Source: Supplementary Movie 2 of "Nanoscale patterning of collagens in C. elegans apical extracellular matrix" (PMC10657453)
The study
The authors examine three cuticle collagens, BLI-1, BLI-2 and BLI-6, using mutants, fluorescent knock-ins and electron and light microscopy. The adult cuticle is made during the last larval stage (L4). Over the dorsolateral and ventrolateral epidermis it has circumferential ridges (annuli) separated by furrows; over the lateral seam cells it has lengthwise ridges (alae). It also has a fluid-filled middle layer crossed by small columns called struts.

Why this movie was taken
To follow one of these collagens in a living animal while the adult cuticle is being made. The worm is an L4 larva, immobilised with levamisole, carrying BLI-2 tagged with mNeonGreen at its C-terminus at the endogenous gene (knock-in syb3293). There is one confocal fluorescence panel in inverted grayscale, so darker means more BLI-2::mNG. Frames are 4 min apart for 116 min; the printed clock reads hours:minutes although labelled "min". The animal may shift during filming. Scale bar 5 µm.

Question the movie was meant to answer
Where is BLI-2 in the L4 cuticle and epidermis, and does its distribution change over time?

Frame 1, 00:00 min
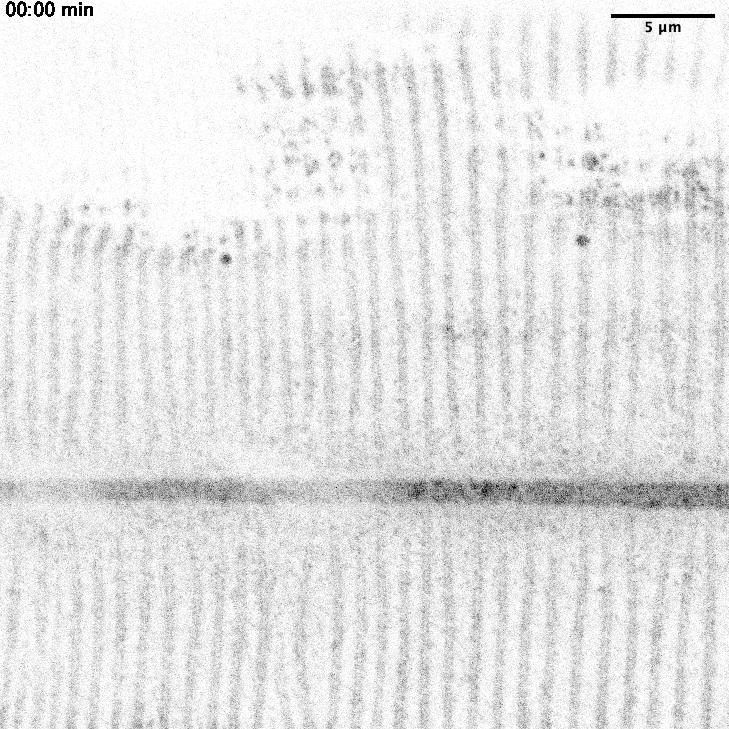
The epidermis of this L4 larva is building its adult cuticle beneath the old one. The syncytial hyp7 cell covers the dorsolateral and ventrolateral surfaces, while the lateral seam cells make the alae. Collagens are made in the epidermis, trafficked through its secretory pathway and assembled outside the apical membrane. Struts link the inner and outer cuticle layers across the fluid-filled middle layer, and in other work losing BLI-1 or BLI-2 removes the struts and lets the layers part into blisters [PMC11304992]. Endogenously tagged BLI-2 lets us ask where this collagen is placed, and whether its early pattern is refined.

At this point BLI-2 already follows the circumferential pattern: it lies in parallel stripes roughly 1.2 µm apart, one per annular repeat. The stripes are diffuse and grainy, without the neat rows of puncta expected of mature struts, so this is probably an early stage of deposition. Without a furrow marker, their exact position relative to the furrows is unresolved. A lengthwise band of stronger, uneven BLI-2 signal, flanked by zones where the stripes fade, probably marks the seam. Irregular puncta far to one side could be secretory vesicles or local matrix deposits. The epidermis beside them looks almost blank but carries very faint stripes at a similar spacing, so BLI-2 there is either sparse or partly out of focus; one frame cannot say which.

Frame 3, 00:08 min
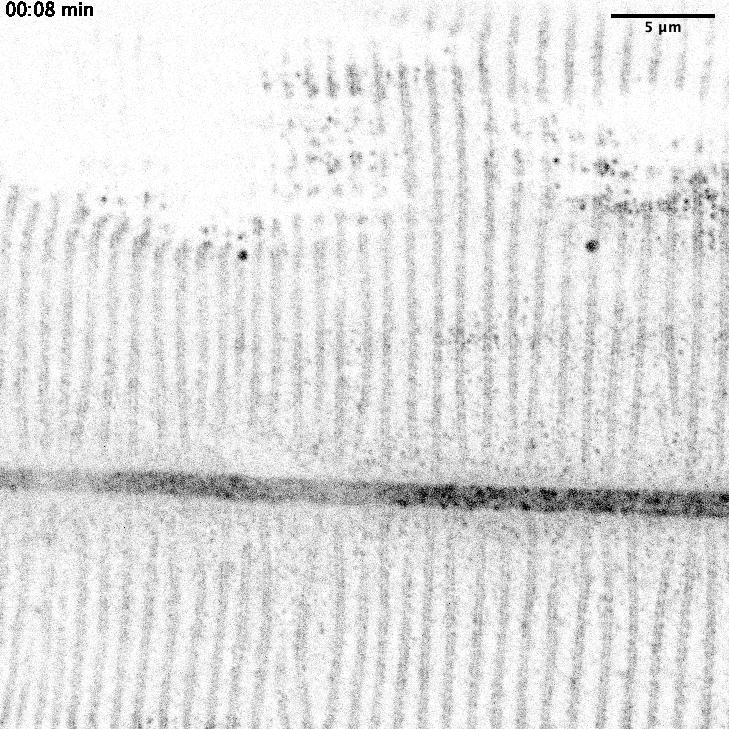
BLI-2 becomes more concentrated and granular along the presumed seam, and its first discrete puncta appear in the flanking epidermis. The annular stripes keep their spacing and diffuse texture as the animal shifts slightly, so the circumferential template is stable over eight minutes and has not yet resolved into strut-like rows. Along part of the seam band, BLI-2 signal strengthens from a fairly smooth smear into dense grains. Near the seam, small puncta emerge between the stripes, where almost none could be made out at the start.

Most of the few inter-stripe puncta that can be matched between 00:04 and 00:08 keep their places among the stripes, which is what deposits fixed in matrix would do. They are therefore more likely nascent matrix clusters, perhaps strut precursors, than secretory vesicles in transit, although tethered vesicles would look the same. More BLI-2 reaching the surface would fit active cuticle synthesis. However, stripes and isolated spots that were already present also look crisper after the first frame, so a small focus change could account for part of the apparent gain. The seam band stays patchy along its length, which may reflect uneven BLI-2 content or depth.

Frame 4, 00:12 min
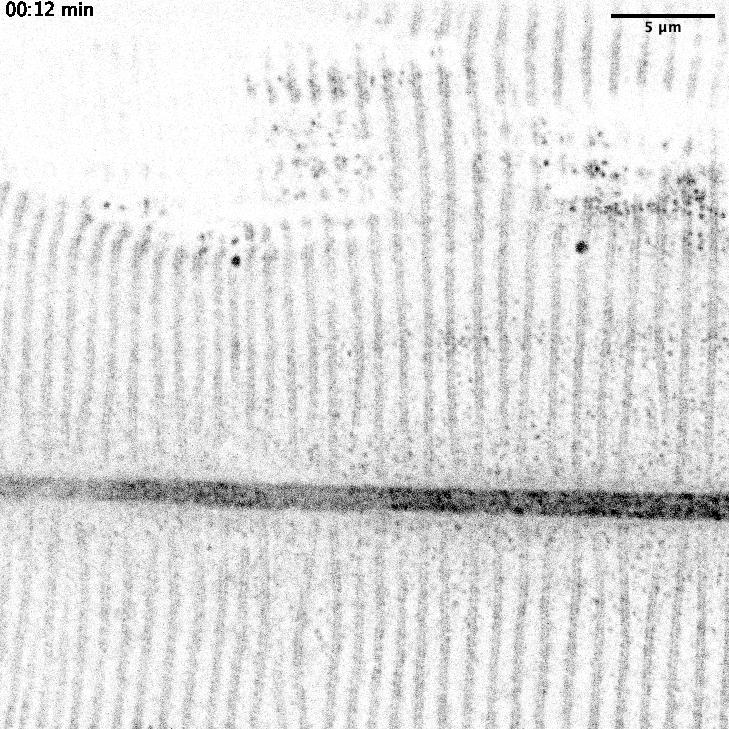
BLI-2 keeps accumulating along the presumed seam while its circumferential template stays fixed. The seam band is denser and more continuous than four minutes ago, with grains along most of its stronger half, yet the annular stripes keep much the same spacing, strength and diffuse texture. This contrast makes a general focus change less likely, although a small tilt of the curved body could still favour the seam. The signal may be collagen within the seam cells or matrix just above them; this view cannot separate the two.

The puncta are mostly fixed in place. The two largest spots shift with the stripes they sit on, as expected of deposits anchored in matrix, though slow-moving organelles are possible. Of the faint puncta between stripes, roughly two-thirds reappear at the same place relative to their neighbours four minutes later, far more than chance would give. That fits BLI-2 clusters nucleating in the matrix better than free carriers; the unmatched minority could be noise or some mobile vesicles. The puncta are becoming more numerous near the seam, and the stripes themselves still show no clear strut-like rows.

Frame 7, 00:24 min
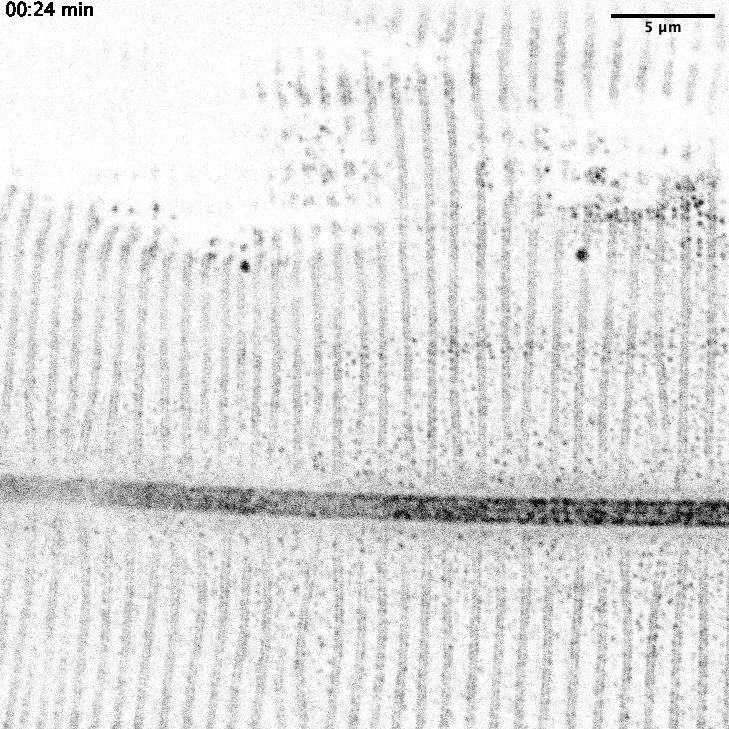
BLI-2 is now being organised more finely: the presumed seam band, previously a patchwork of grains, has gained internal structure. Along its stronger half, BLI-2 first concentrates at the two margins, and by 24 min a faint third strand runs between them, with the three about half a micrometre apart. Short transverse bars also cross the band at 24 min. Adult alae have three ridges [PMC9401183], so collagen is probably beginning to sort along the forming alae, although better focus on the seam could reveal structure already there.

In the neighbouring epidermis, puncta between the stripes become more numerous and distinct, while the stripes keep their spacing and diffuse texture. Most inter-stripe puncta hold their places from one frame to the next, which favours matrix-anchored strut precursors over mobile carriers; stationary vesicles remain possible. Within a few micrometres of the seam they look scattered. Farther out, toward the end of the body where puncta are densest, they favour the middle of each inter-stripe space rather than the flanks of the stripes. BLI-2 clusters therefore already follow the annular repeat, as a sparse and broken mid-space row.

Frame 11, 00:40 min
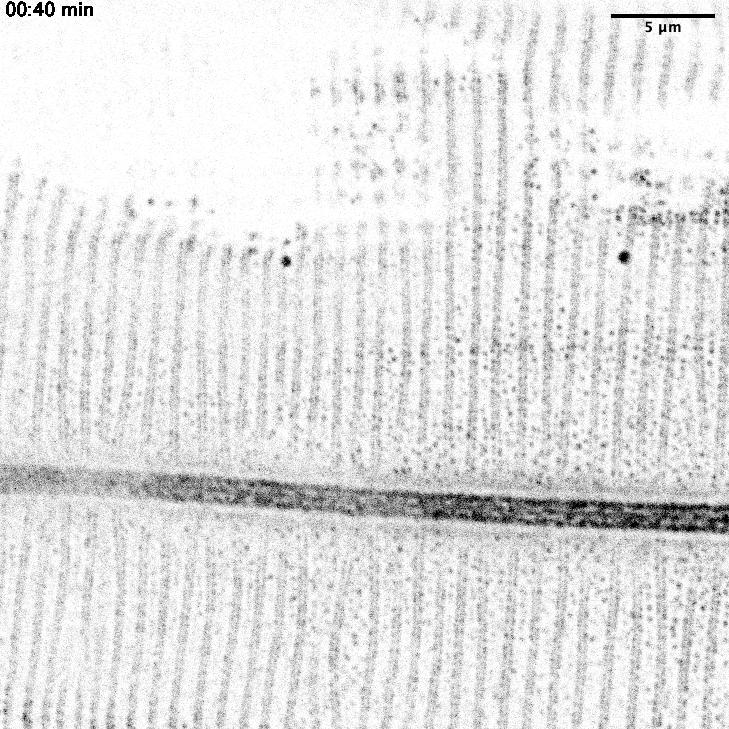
BLI-2 is being added as a growing field of discrete sites between the annular stripes, which probably represent early strut assembly. Over 16 minutes, puncta increase gradually on both sides of the seam, and they also become clearer farther from it and along the body, beyond what the animal's roughly 2 µm slide explains. Most of those seen at 24 min are still in place at 40 min. Away from the seam, at the puncta-rich end, they cluster midway between neighbouring stripes, forming a loose central row in each space; within a few micrometres of the seam they remain more scattered. In other work adult struts form three rows per annulus, two flanking the furrows and a more variable central one [PMC11529277], so these may be the central rows. The stripes persist with little fading and total BLI-2 signal stays roughly level, so the movie cannot tell whether the puncta draw on newly secreted collagen or on diffuse collagen already present.

Along the presumed seam, BLI-2 now forms more continuous lengthwise strands, two at the margins and one between them, separated by pale lines. The transverse bars I stressed at 24 min are less distinct, so they were transient or partly a focus effect. The two large deposits again travel with their stripes, supporting matrix anchorage.

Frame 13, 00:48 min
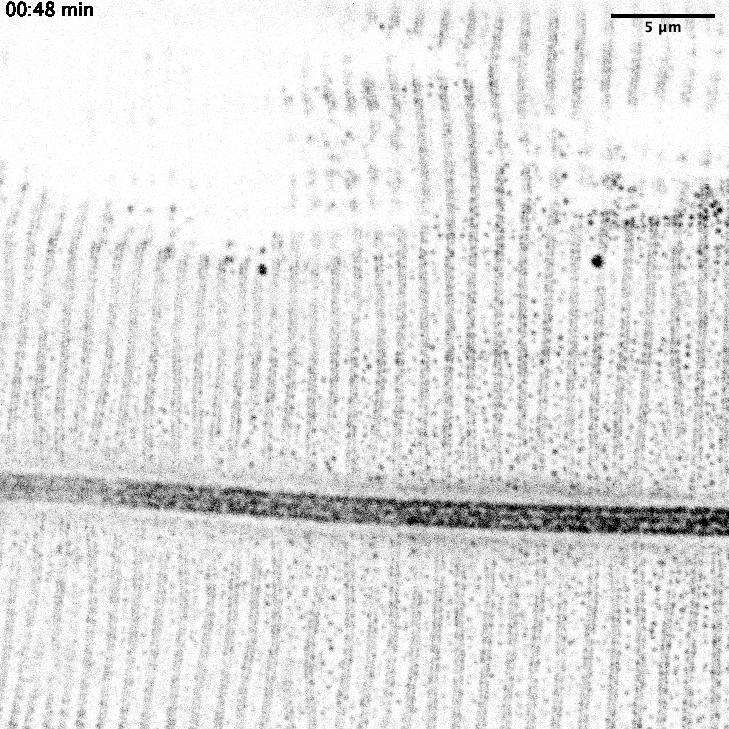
BLI-2 puncta continue to build up in the gaps between the annular stripes, and their order becomes easier to see. On both sides of the presumed seam, toward the end of the body where puncta are densest, many line up in short, broken rows parallel to the stripes, mostly midway between two of them. Close to the seam they remain scattered, and toward the other end they are still sparse. About three-quarters of the inter-stripe puncta keep their places for eight minutes while the animal slides about 1 µm. That favours matrix-anchored strut precursors over free vesicles, though tethered vesicles are not excluded. The stripes persist, so the two BLI-2 pools coexist, and on the far side of the seam a few stripes begin to look grainy along both edges.

Along the presumed seam, BLI-2 looks more even by 48 min, but the paler stretch first weakened at 44 min, so focus may explain much of this gain. The start of the densest stretch moves with the animal, suggesting that the unevenness belongs to the tissue, through local collagen content or depth.

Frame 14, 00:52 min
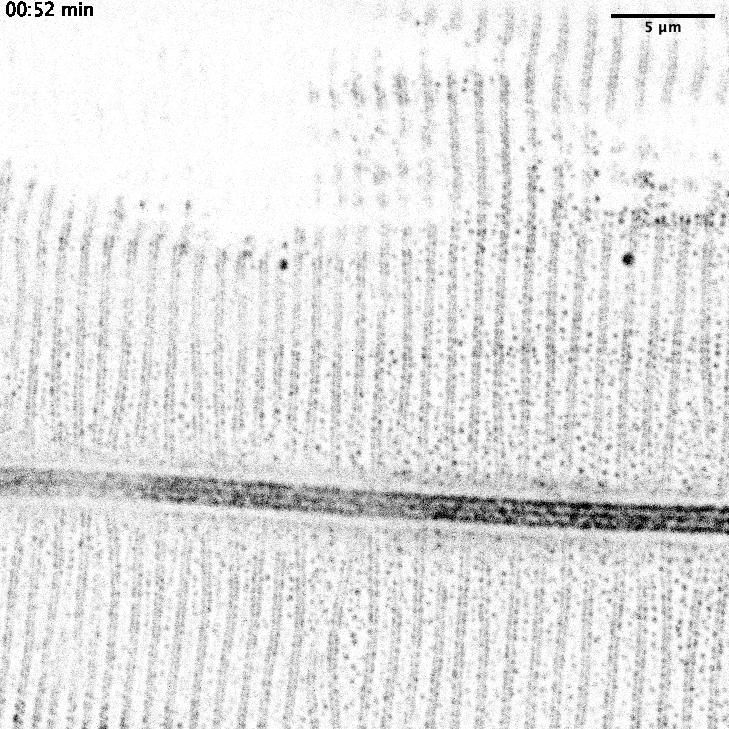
BLI-2 patterning changes little in these four minutes, and the animal's movement mainly tests which BLI-2 is fixed in place. The epidermis and its matrix slide about 1 to 1.5 µm, and the two large deposits travel with their stripes. Most inter-stripe puncta also keep their places among their neighbours, now for about 12 minutes, which further favours anchored strut precursors over free vesicles. Puncta remain dense between persistent stripes and, away from the seam, mostly occupy the middle of each space. On the far side of the seam, some stripes now begin to read as two faint lines of grains with a slightly paler core. Diffuse BLI-2 there may be starting to condense into two rows, although the lines are only about 0.3 µm apart, near the resolution limit.

Along the seam, a paler stretch has returned between two denser ones, so the evenness I noted at 48 min was probably mostly focus rather than lasting BLI-2 gain. In the densest part, lengthwise BLI-2 strands separated by pale lines are sharper, consistent with collagen following the forming alae, although a small tilt could contribute.

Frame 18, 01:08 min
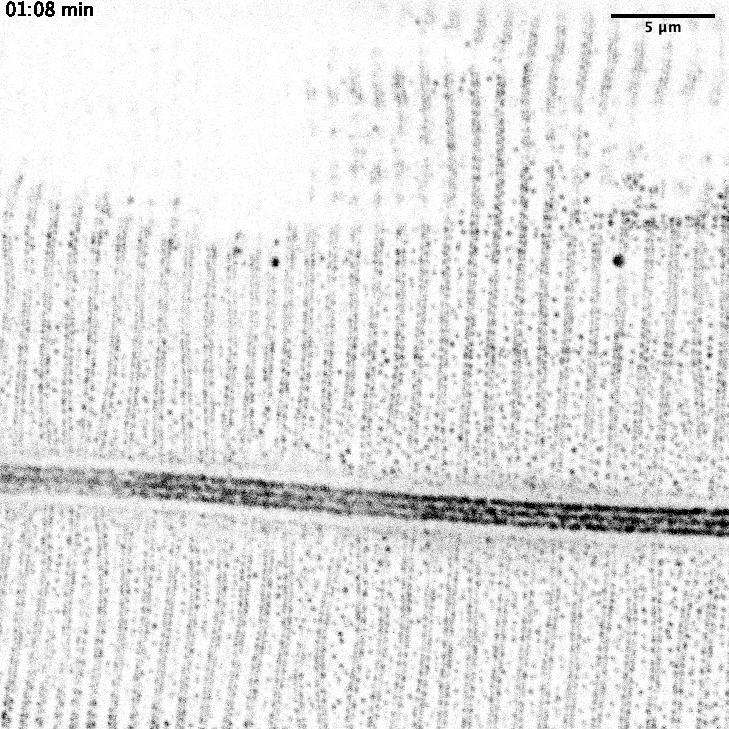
BLI-2 is being refined on both tissues at once: its seam strands sharpen, and its annular stripes begin to split into paired rows. In the densest part of the presumed seam, the three strands already present become more continuous as the two pale lines between them deepen steadily, and three strands can now also be followed in the neighbouring dense stretch. Signal in the pale lines hardly changes while the strands gain, so added focus alone is an unlikely explanation. Three strands match the three ridges of adult alae, and in other work BLI-2 forms three lengthwise stripes on those ridges in adults [PMC11529277]. Seam-cell actin and a provisional matrix are known to prefigure the ridges [PMC9401183] and probably guide collagen here too, though neither is visible.

In the flanking epidermis, BLI-2 puncta increase most toward the end of the body where they were sparse. On the far side of the seam especially, many stripes now show two lines of grains about 0.3 µm apart with a paler core, while a looser row of puncta runs midway between stripes. That matches the arrangement of adult struts, two furrow-flanking rows and a more variable central row per annulus [PMC11529277], although no furrow marker is present here.

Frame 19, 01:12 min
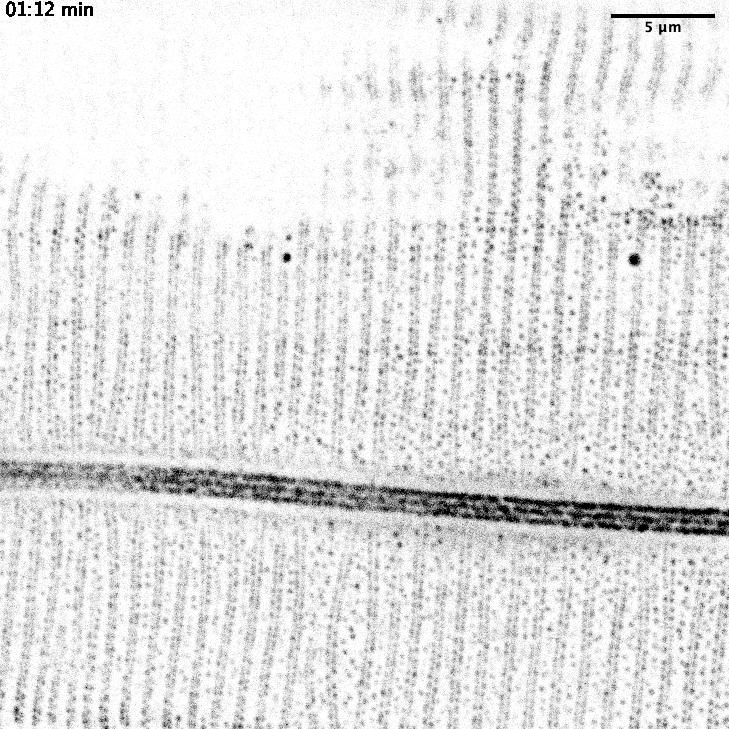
BLI-2's arrangement changes only slightly in these four minutes, so the matrix pattern appears to be consolidating rather than starting a new step. Along the presumed seam, the paler stretch between the two denser ones fills in partly, and its lengthwise strands, especially the one at the margin, are easier to trace across it. BLI-2 may be extending along the strands already resolved on either side. However, this stretch has faded and recovered before, so a small change in focus could explain the gain. The three strands still look grainy, suggesting that collagen along each prospective ridge is not yet uniform.

In the flanking epidermis, the body slides by roughly 0.5 to 0.8 µm, and the two large deposits and a puncta cluster beside the seam travel with nearby stripes, again as expected of anchored matrix. Many stripes keep their paired lines of grains through this movement, most clearly on the far side of the seam, so the pairing is not a flicker. A looser row of puncta still occupies the middle of each space, and only close to the seam do puncta look scattered. Strut-like order is thus widespread over the epidermis, though uneven.

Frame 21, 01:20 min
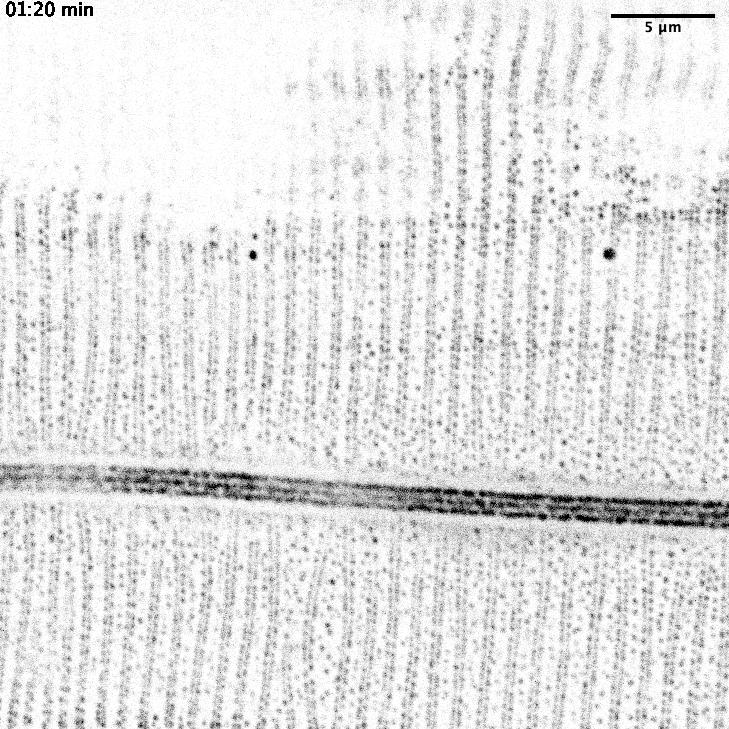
BLI-2 continues to condense along the prospective alae, though not equally along their length. In the dense stretch next to the densest one, the three strands already traceable there gain contrast and look more beaded by 01:20. In the densest part the marginal strands stay strong and beaded, while the middle one weakens slightly. The paler stretch between them is faint again, with BLI-2 mainly at its margins, so the partial filling I noted at 01:12 was probably a focus change or fluctuation.

In the flanking epidermis, many stripes resolve into two closely spaced lines of grains, now also on the puncta-rich side of the seam where they had been more solid. The core of these stripes pales while their edges hold, so diffuse BLI-2 is probably condensing into two rows, although the spacing is near the resolution limit. A looser row of puncta persists midway between stripes. In the area that had looked blank, very faint stripes strengthen slightly and a few weak puncta appear. The two large deposits slide about 1.2 and 1.6 µm with their stripes, moving slightly apart, which suggests that the body is straightening or stretching rather than that BLI-2 is being rearranged.

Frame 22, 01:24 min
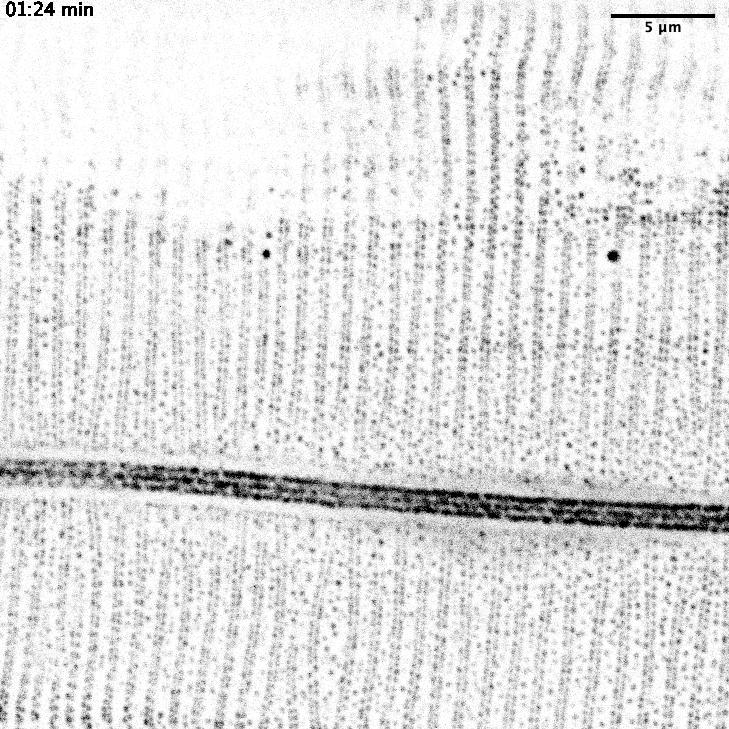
BLI-2 keeps its three-strand arrangement along the presumed seam, and the strands can now be followed almost without a break between the two denser stretches. The intervening paler stretch has darkened again, with lengthwise strands and pale lines visible inside it. Since it has repeatedly faded and recovered, I read this as strands already present coming back into focus, perhaps with some added collagen, rather than a burst of deposition. The neighbouring dense stretch is also darker and more sharply beaded, while the adjacent annular stripes change little.

The two large deposits move about 0.6 and 0.2 µm in the same direction and end up closer together, reversing the separation seen at 01:20. The tissue is therefore probably flexing reversibly, carrying its anchored matrix with it. Paired lines of grains persist within many annular stripes despite this movement, strengthening the case for substructure there, and a looser row of puncta still lies midway between stripes except close to the seam. Along the edge of the area that had looked blank, the faint stripes are now easier to see and a few small puncta stand on them, so BLI-2 may be starting to condense there too.

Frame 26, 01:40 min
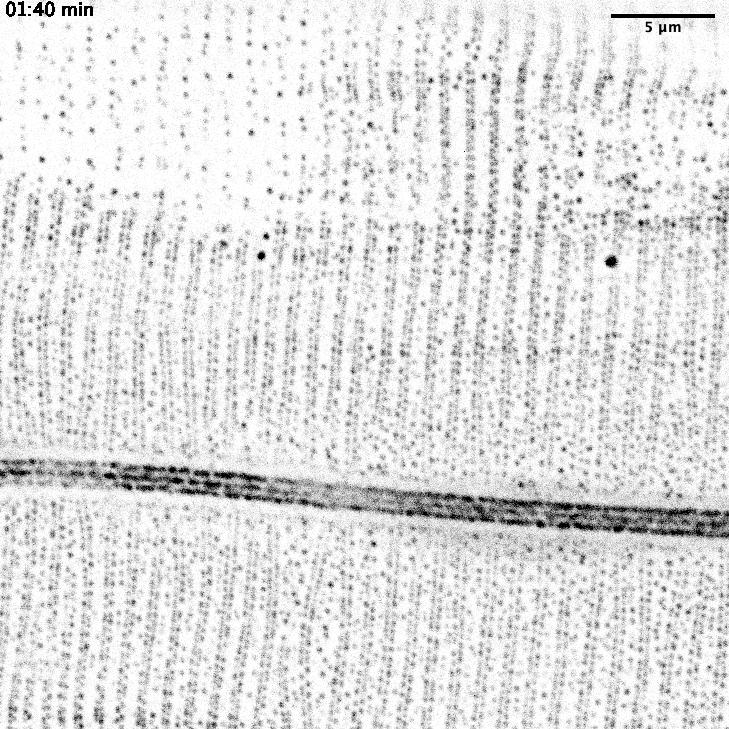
BLI-2 condenses into new puncta across the epidermis that had looked blank, probably a late wave of strut nucleation. The faint stripes there strengthen first, and puncta then appear on them a few at a time: about 10 can be counted at 01:24, 20 at 01:28, 30 at 01:32, 50 at 01:36 and 66 at 01:40. They form sparse, broken rows roughly 1.1 to 1.2 µm apart, about one row per annulus. A shift of focus could favour this area, but the puncta appear one by one over 16 minutes, they start on a template already in view, and the epidermis just beside them shows no matching jump in sharpness. Nucleation on an annular stripe of diffuse BLI-2 therefore explains this better. In the neighbouring epidermis, paired lines of grains become clearer in several stripes.

Along the presumed seam, the middle strand of the densest part blurs and the paler stretch fades, while the marginal strands and their beads keep their places and the other dense stretch keeps three sharp strands. A local change of depth could explain this, but so could collagen rearranging in that segment, and the movie does not decide between them.

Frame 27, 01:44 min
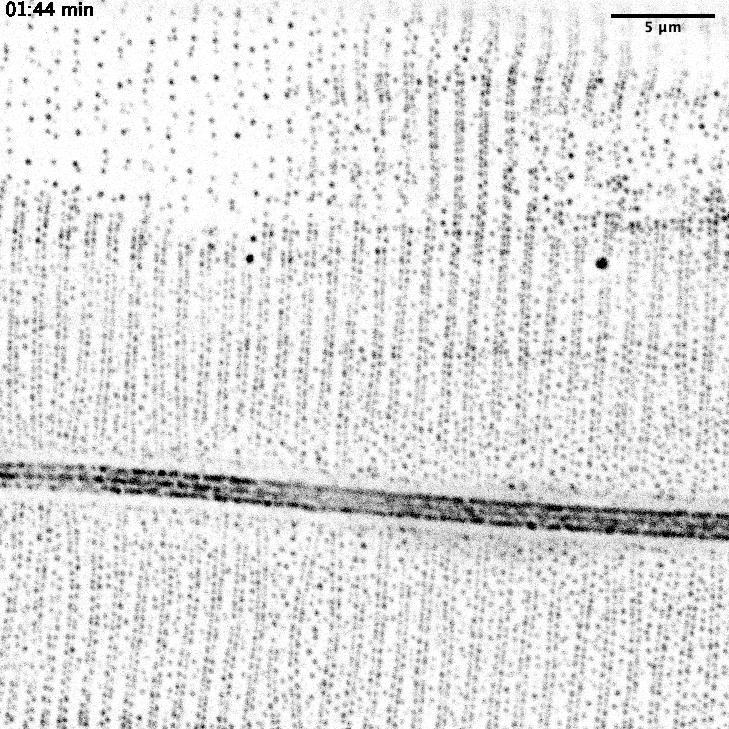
BLI-2 goes on condensing at the new sites in the epidermis that had looked blank, while the rest of its pattern holds. The number of puncta there no longer rises, but the same puncta become about a third stronger in four minutes. The faint stripe signal between them has largely faded, so these sites are probably growing as diffuse BLI-2 gathers into them, with newly secreted collagen perhaps contributing. The neighbouring epidermis does not sharpen to match, which makes a general focus change a poor explanation. Recognisable groups keep their arrangement and annular register as the body slides about 0.5 µm, and the two large deposits move almost equally, so there is little of the earlier flexing. Such stability makes free vesicles unlikely and fits struts, or their precursors, fixed in the matrix.

Next to this area, many stripes resolve into two lines of grains about 0.3 µm apart. In other work, struts form rows flanking the furrows, with a more variable row between [PMC11529277], so these pairs may be the flanking rows, though no furrow marker confirms it. Along the presumed seam, the strands and the faint intervening stretch are almost unchanged.

